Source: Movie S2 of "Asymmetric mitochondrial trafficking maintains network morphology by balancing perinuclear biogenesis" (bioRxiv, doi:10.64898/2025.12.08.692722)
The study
The authors grow COS-7 cells (immobile, fibroblast-like) on micropatterned coverslips that give them a reproducible arch shape with two tips, label mitochondria with a photoconvertible protein, and measure how mitochondria and their contents move through the cell. They combine this with computer simulations and changes to motor adaptor proteins.

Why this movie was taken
It is the fast-frame-rate imaging used to follow single mitochondria. No motor perturbation is mentioned. Cells express matrix-targeted mEos3.2 for 48 h; its native form is green. Widefield fluorescence, one frame every 2 s. Two panels side by side; whether they are two cells is not stated. Dashed line: cell outline from phase contrast. Arrows at the bottom define anterograde (purple, rightward, towards the periphery) and retrograde (orange, leftward, towards the perinuclear area); arrowheads in these colours are author annotations of runs. The clock appears to be min:s, from 0:02 to 3:42 in the frames checked, although the caption gives 15 min in total. Scale bar 5 µm.

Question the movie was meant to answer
How do individual mitochondria move over seconds to minutes, in which directions, and how fast?

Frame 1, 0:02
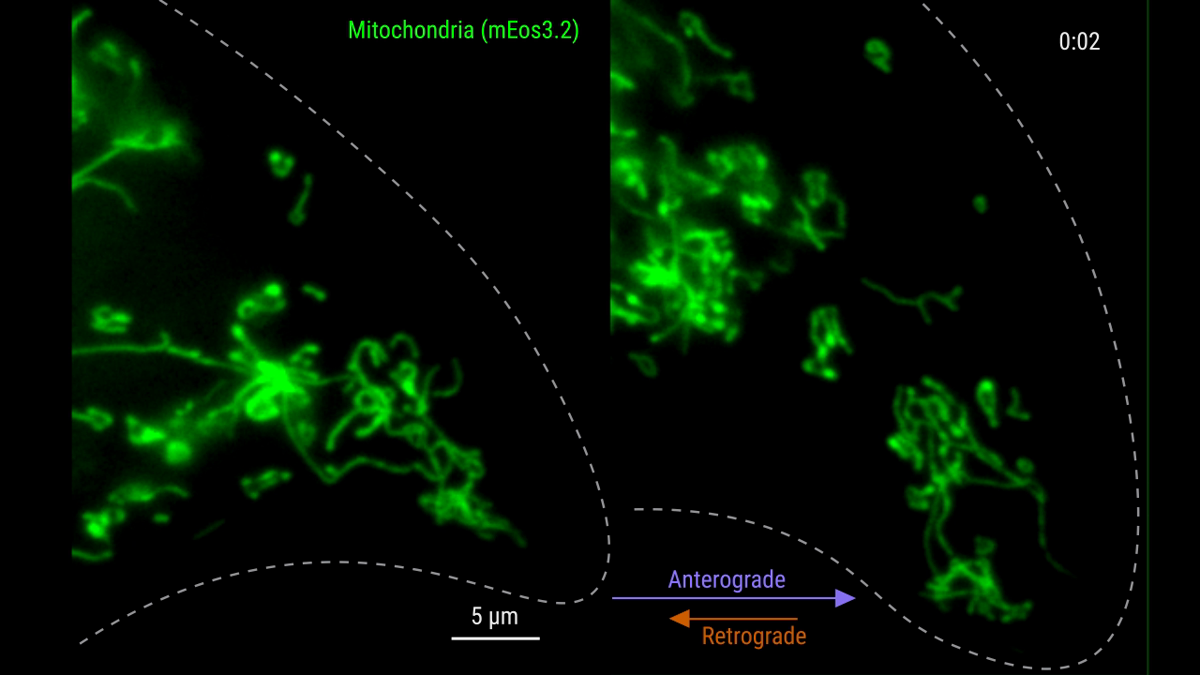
These COS-7 cells distribute mitochondria between the perinuclear area and the tips of the arch, and matrix-targeted mEos3.2 marks the interior of each organelle. In mammalian cells generally, microtubules are the long-range tracks: kinesin-1 pulls mitochondria mostly outward and dynein inward, both coupled through TRAK adaptors and Miro on the outer membrane, while fusion and fission set how large a piece must be hauled. Neither tracks nor motors are labelled here, so they have to be inferred from direction, speed and pauses. The fixed cell shape gives those directions meaning, and imaging every 2 s should resolve individual runs.

At the start, the population is split between tangled assemblies and small separate mitochondria. Dense tangles lie toward the cell interior and again near the tip, joined in places by thin tubules; in the left panel, one long tubule reaches from the perinuclear side into a bright hub. Such straight stretches probably follow microtubules or are under tension. Widefield blur leaves open whether the hub is one fused network or overlapping mitochondria. Short rods and rings, about 1–3 µm long, lie alone in otherwise mitochondria-free cytoplasm and are plausible candidates for transport. The outermost few micrometres at the tips are nearly empty. One frame cannot show which mitochondria are moving.

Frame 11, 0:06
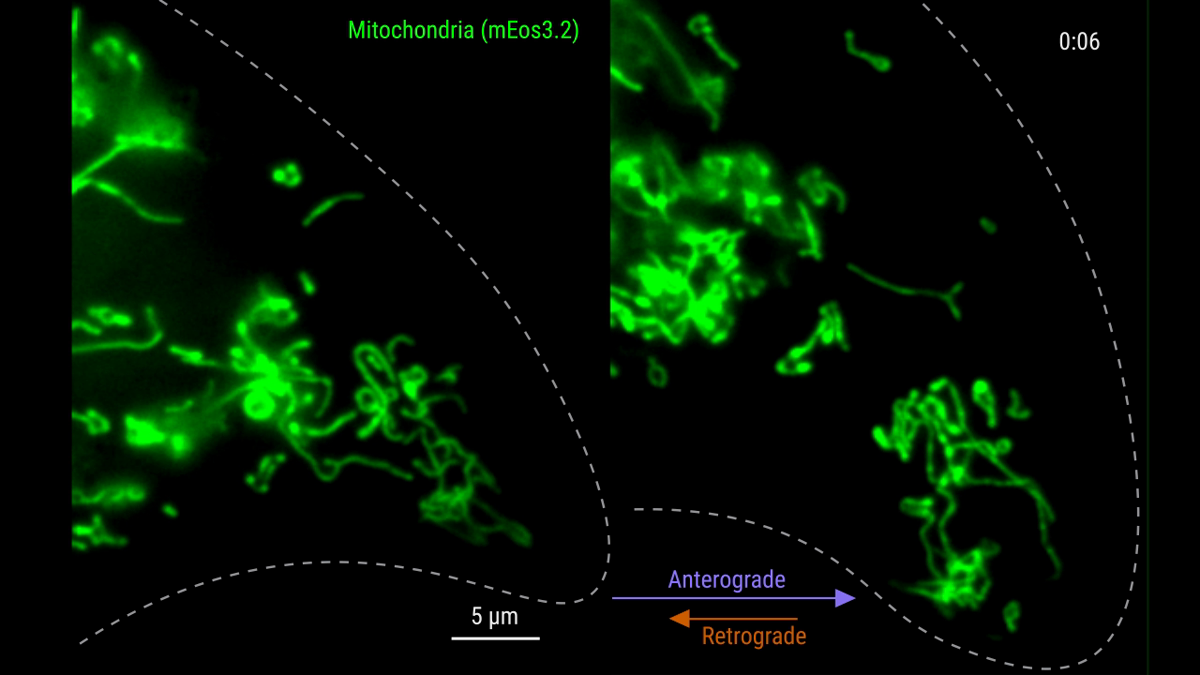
Motors are probably pulling on parts of these mitochondria while other parts stay anchored, so over this interval they mostly stretch and change shape rather than travel as whole organelles. In the first panel, a tubule at the perinuclear network lengthens outward, its front gaining about 2.6 µm while its rear stays joined. In the second panel, the isolated tubule between the interior and tip tangles extends its perinuclear end inward by about 1 µm while its forked end holds, and the compact cluster beside it is drawn out the same way. Near the first panel's convex edge, a short rod lengthens outward with its inner end nearly fixed. Opposing motors or tethers could both supply the hold.

The long tubule entering the hub divides: it becomes beaded, a gap opens and persists, and its new end curls back. That fits fission, probably Drp1-driven, with release of the tension suspected earlier. A piece also separates from the outermost tangle, though it may only have overlapped it.

About four successive images share each 2 s clock step, so at the stated 2 s per image the clock runs about fourfold slow. This interval then lasts about 12 s, and the pulled ends move at roughly 0.1–0.2 µm/s.

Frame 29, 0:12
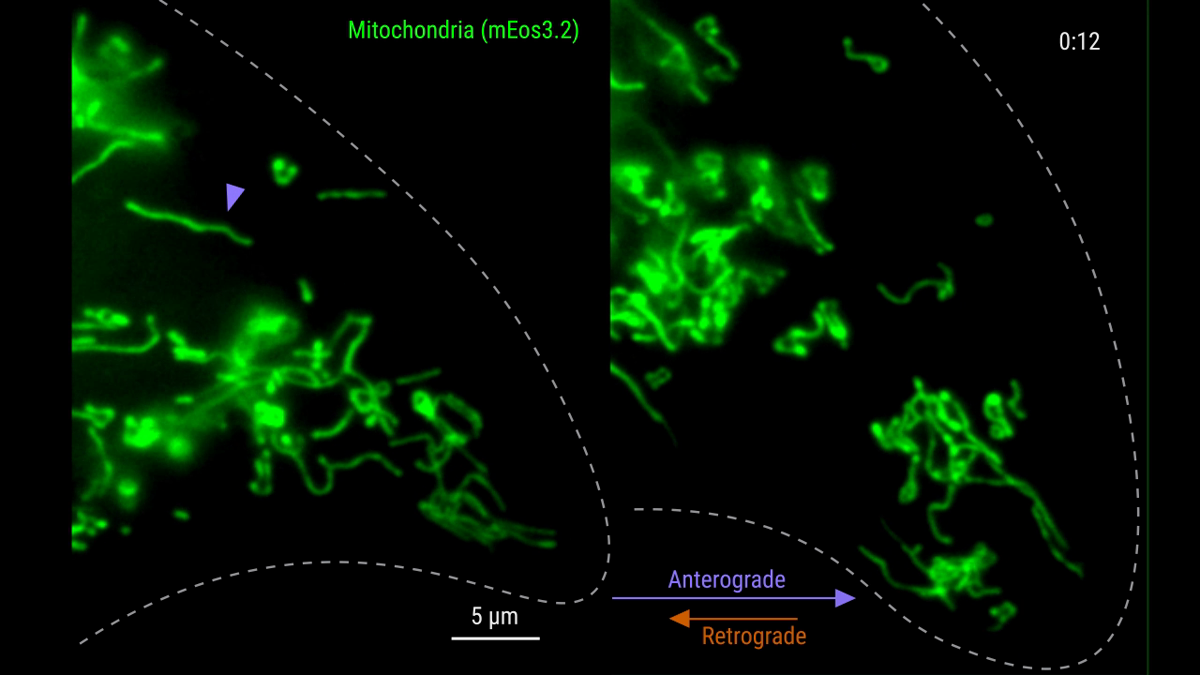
The first clear long-range run begins here: the tubule that was lengthening from the perinuclear network frees its rear end at about 0:08 and travels outward. Its front leads, the rear follows, and by 0:12 the front has gone another 4 µm or so, with the tubule about 7 µm long. A cluster of motors, probably kinesin-1, is therefore hauling the whole organelle. At 2 s per image this takes about 24 s, so the average is only about 0.2 µm/s, probably because the rear was held for the first part. Its release could be fission or the end of an overlap.

Elsewhere, pulling still reshapes anchored mitochondria. In the other panel, the forked tubule's inner end slides back outward and its waves return, so the earlier inward stretch was reversible, as expected if a motor let go while the outer end stayed held. A thin tubule now projects outward from the perinuclear side. The tip tangles extend strands toward the edge, while the lowest also sends one inward, so opposite pulls act within micrometres.

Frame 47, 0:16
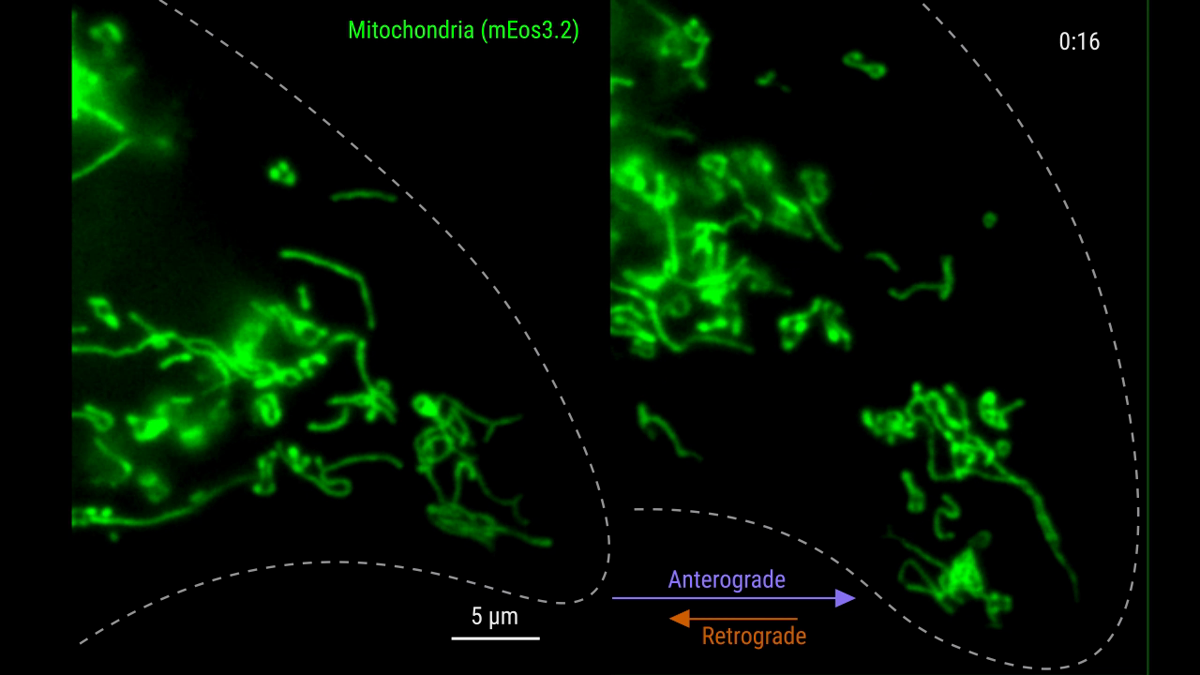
Motors carry the long tubule onward as one unit: it travels another 9 µm outward and keeps its length near 7 µm, while nearby short mitochondria barely move. At 2 s per image this takes about 24 s, so the average is about 0.4 µm/s. The run is uneven, with bursts up to about 0.7 µm/s between slower steps, as expected when motors drag a long cargo through obstacles or drag from other attachments. Its leading end then bends sharply toward the hub and its rear still lies on the old line, as if the front had switched to a crossing microtubule.

In the other panel, a short rod leaves the perinuclear mass along the author-marked anterograde run and moves outward toward the forked tubule, and the thin tubule seen earlier now travels as a separate piece.

Pulling also extends the network. A thin tubule grows outward along the concave edge until it reaches a peripheral pair. The severed tubule's curled end straightens and meets the hub again. Either contact could be fusion or overlap; matrix label alone cannot tell.

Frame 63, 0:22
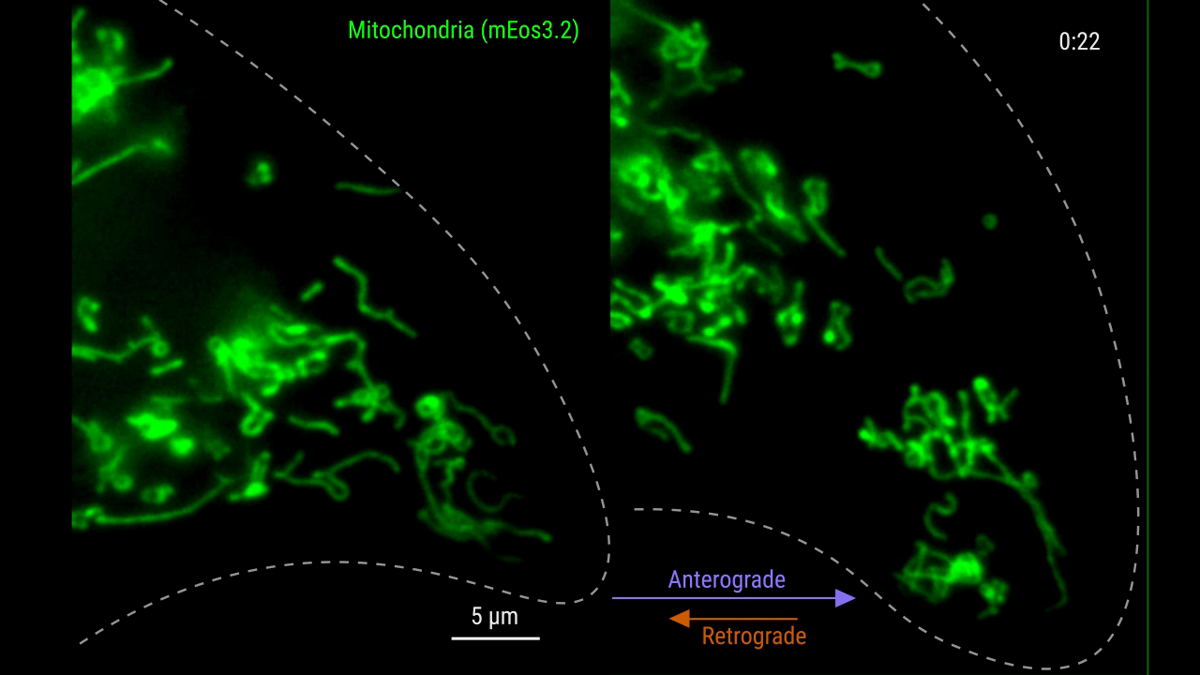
The long tubule's fast run breaks up into a slower, steered advance, probably because motors on its front engage a different track. The front reaches the hub's outer edge but then swings outward without visibly joining it. The rear meanwhile follows by about 3 µm, leaving the tubule kinked into a zigzag. Pulling from two tracks or a snag at mid-length could produce that shape; neither is visible.

The severed tubule's contact with the hub also fails, and the gap reopens, so the meeting suggested at 0:16 was overlap or a brief contact rather than stable fusion. By contrast, the tubule along the concave edge keeps its peripheral contact.

In the other panel, the outgoing short rod comes up to the forked tubule, whose inner part folds back outward; the two stay close but do not clearly merge. A tubule from the perinuclear mass bends sharply and extends toward the concave edge, so pulling is not confined to the anterograde–retrograde axis.

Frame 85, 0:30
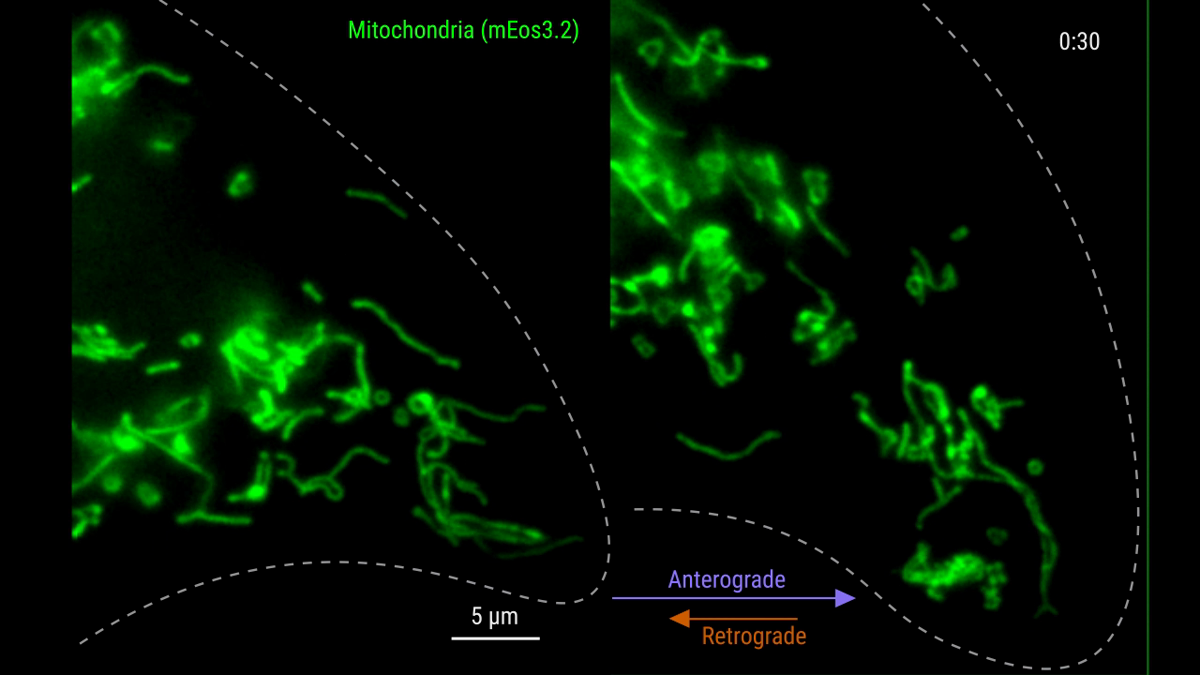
Inward transport now shows clearly alongside outward transport. In the second panel, a dumbbell-shaped mitochondrion that had stayed nearly still thins, then runs 6–7 µm inward to the perinuclear tangle, mostly after 0:26 and at up to about 0.9 µm/s. This is the first clear retrograde run, probably dynein-driven. Whether it fuses there or only overlaps is unclear.

Near the concave edge, a hairpin-folded mitochondrion is drawn out into a tubule about 6 µm long. Its front advances about 5 µm and its rear about 2 µm, so motors probably pull mainly at the front. The long zigzag tubule also straightens and moves 2–3 µm outward, so its snag was temporary. At the marked anterograde run beside a compact pair, a very thin, dim tubule about 3 µm long appears and is lost again by 0:28, so little material moves and its fate is unknown.

Connections along the concave edge break: the extended tubule loses the peripheral contact it kept at 0:22. Higher up, another tubule withdraws inward and leaves its swollen outer end behind, probably by fission under tension. The tubule that had extended from the perinuclear mass curls back, so that extension was reversible.

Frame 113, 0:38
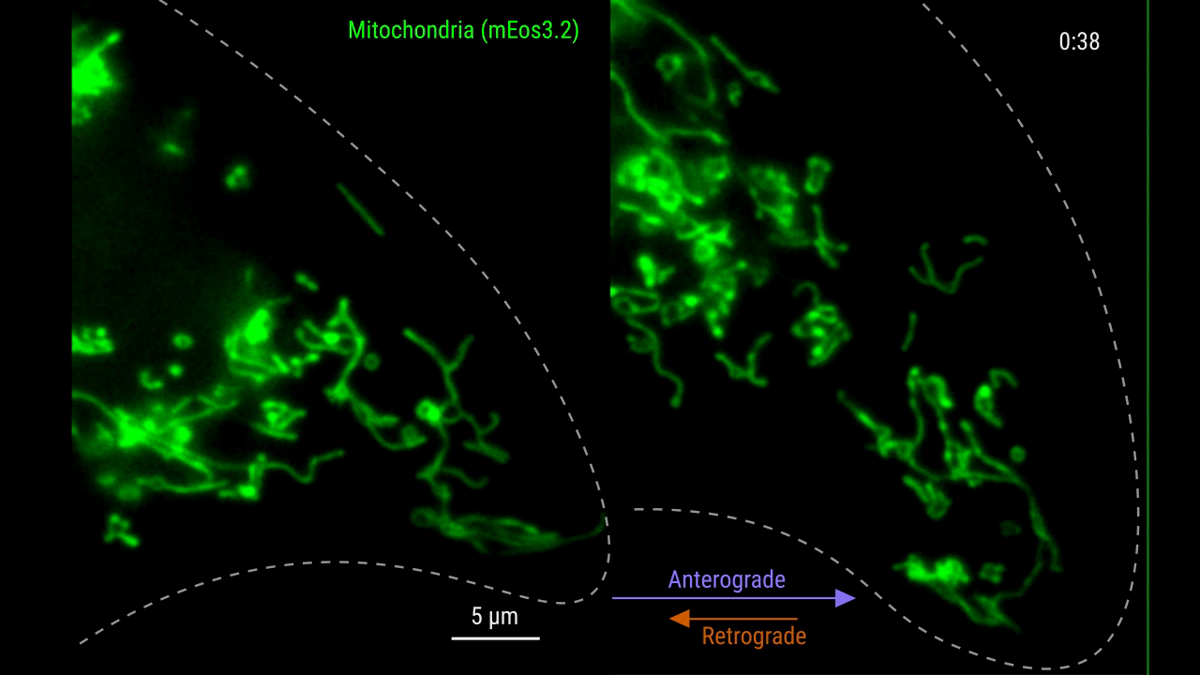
Transport is now bringing separate mitochondria back into contact with the networks. The long tubule ends its outward run beside the first panel's tip tangle: it touches the tangle's bright swelling at about 0:30, lets go, curls its outer end inward and becomes forked. By 0:38 a strand joins the fork to a small loop next to the swelling. At 0:34 a thin arm of the tip tangle also meets the hub's outer branch, and by 0:38 this arm is letting go at its tip end while still reaching the hub side. Fusion through mitofusins and OPA1 is plausible for both, but overlap is not excluded.

The tubule near the concave edge reverses: its inner end stretches back to touch perinuclear strands, and its outer end then withdraws about 2.5 µm. In the second panel, an isolated tubule shortens, turns almost crosswise and moves roughly 6 µm to the perinuclear tangle, probably dynein-driven along a different track.

Separation continues too. A forked piece leaves the hooked edge of that tangle, and the isolated forked tubule, wound into a ring, opens into branches, apparently shedding a short rod. Thin strands still explore the tip: one reaches the cell outline, while in the other panel the outermost strand bends back to the lowest cluster.

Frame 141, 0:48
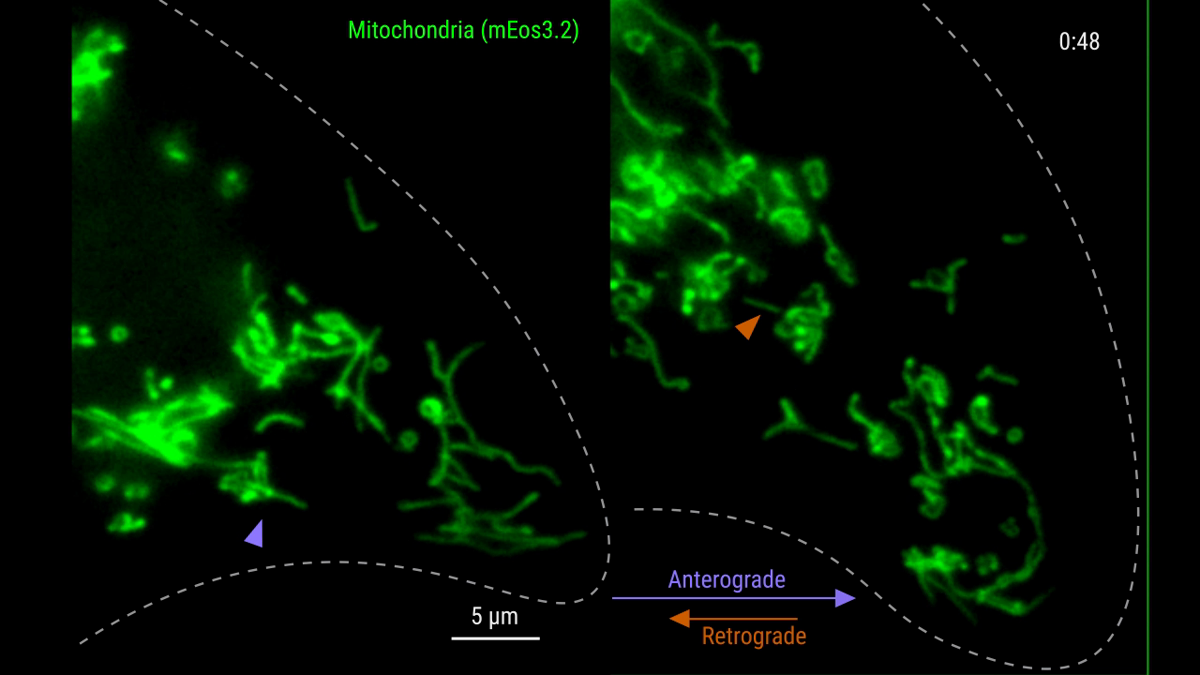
Transport continues in both directions, with cargo shape changing along the way. In the second panel, the forked piece shed from the perinuclear tangle folds into a compact rod and moves about 4–5 µm outward, mostly by 0:42, along the author-marked anterograde run. It then slows while its outer end stretches toward the tip cluster and its inner arms reopen. A kinesin-driven front working against a held rear would explain this.

The opposite run is harder to trace. At 0:46 a short rod near the tip tangle drifts inward to the compact ringed cluster beside the perinuclear network, and by 0:48 a rod emerges on its inner side, marked retrograde. They may be one organelle carried past the cluster by dynein, about 7 µm in 10 s, or a strand pulled from the cluster.

Networks keep breaking and remodelling. The tip tangle's inward arm separates as a compact piece. In the first panel, the arm that had linked hub and tip tangle is fully clear of the tip by 0:42. The tubule near the concave edge withdraws, and a compact cluster there sends a short projection outward. The tip bundle splays into crossing strands, and the one that touched the cell outline retracts, while a branch above lengthens outward by 3–4 µm.

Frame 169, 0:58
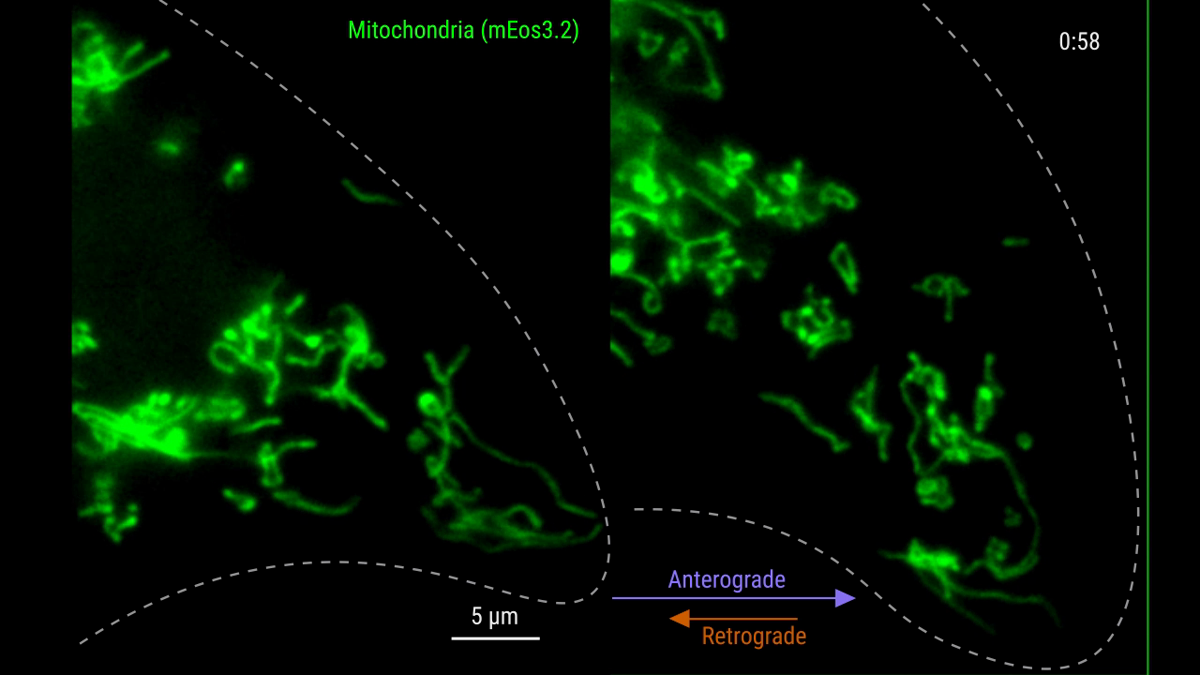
Pulling now breaks the compact cluster near the concave edge into separate cargoes. Its outer projection leads while a small compact piece stays behind, and the moving part opens into a branched tubule. By 0:58 the long outer branch, about 5 µm, has advanced its tip by roughly 3 µm and seems to separate from the upper branch. Kinesin pulling at the front against a held rear would fit, with fission or disentangling releasing the remnant. This outlasts the anterograde arrowhead.

In the second panel, the retrograde rod disappears by about 0:50 at the perinuclear tangle's edge, probably having joined or slipped over it. The forked mitochondrion approaches its outer neighbour, contracts, then stretches into a tubule of about 5–6 µm with little net travel, so stretching need not mean transport.

At the tips, one strand lengthens by about 3 µm to the cell outline and the bundle folds into loops. In the other cell tip, the lowest cluster extends strands both inward and outward, again showing opposing pulls.

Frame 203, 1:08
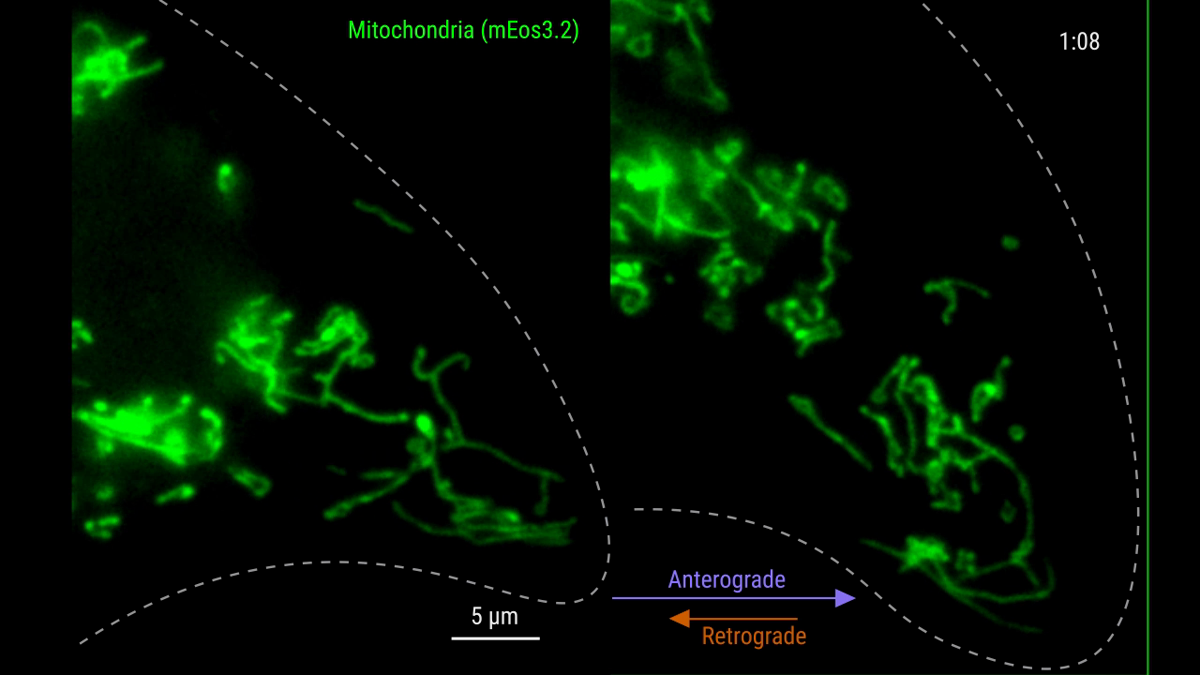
Transport and stretching now bring the first cell's hub and tip tangle back into contact, after the link of 0:34 was lost. The hub pushes its outer branch forward by about 2 µm until it reaches the tip tangle's bright swelling at 1:02; the contact thins and a narrow gap may have reopened by 1:08, so lasting fusion is doubtful. The long branch near the concave edge, whose separation was uncertain at 0:58, is now clearly free. It moves about 3 µm outward and meets the same tangle from below, while its former partner folds into a compact piece behind it. Kinesin-led pulling followed by fission or untangling would explain this.

Other cargo reverses: a compact mitochondrion beside the inner tangle moves to the inner end of the hub's branch, then returns about 2.5 µm inward, as if dynein won after a brief contact. The tip bundle also withdraws from the cell edge while extending inward.

In the second panel, the stretched tubule straightens and now travels nearly 2 µm outward, so stretching here preceded movement. Nearby, a closed loop opens into a tubule.

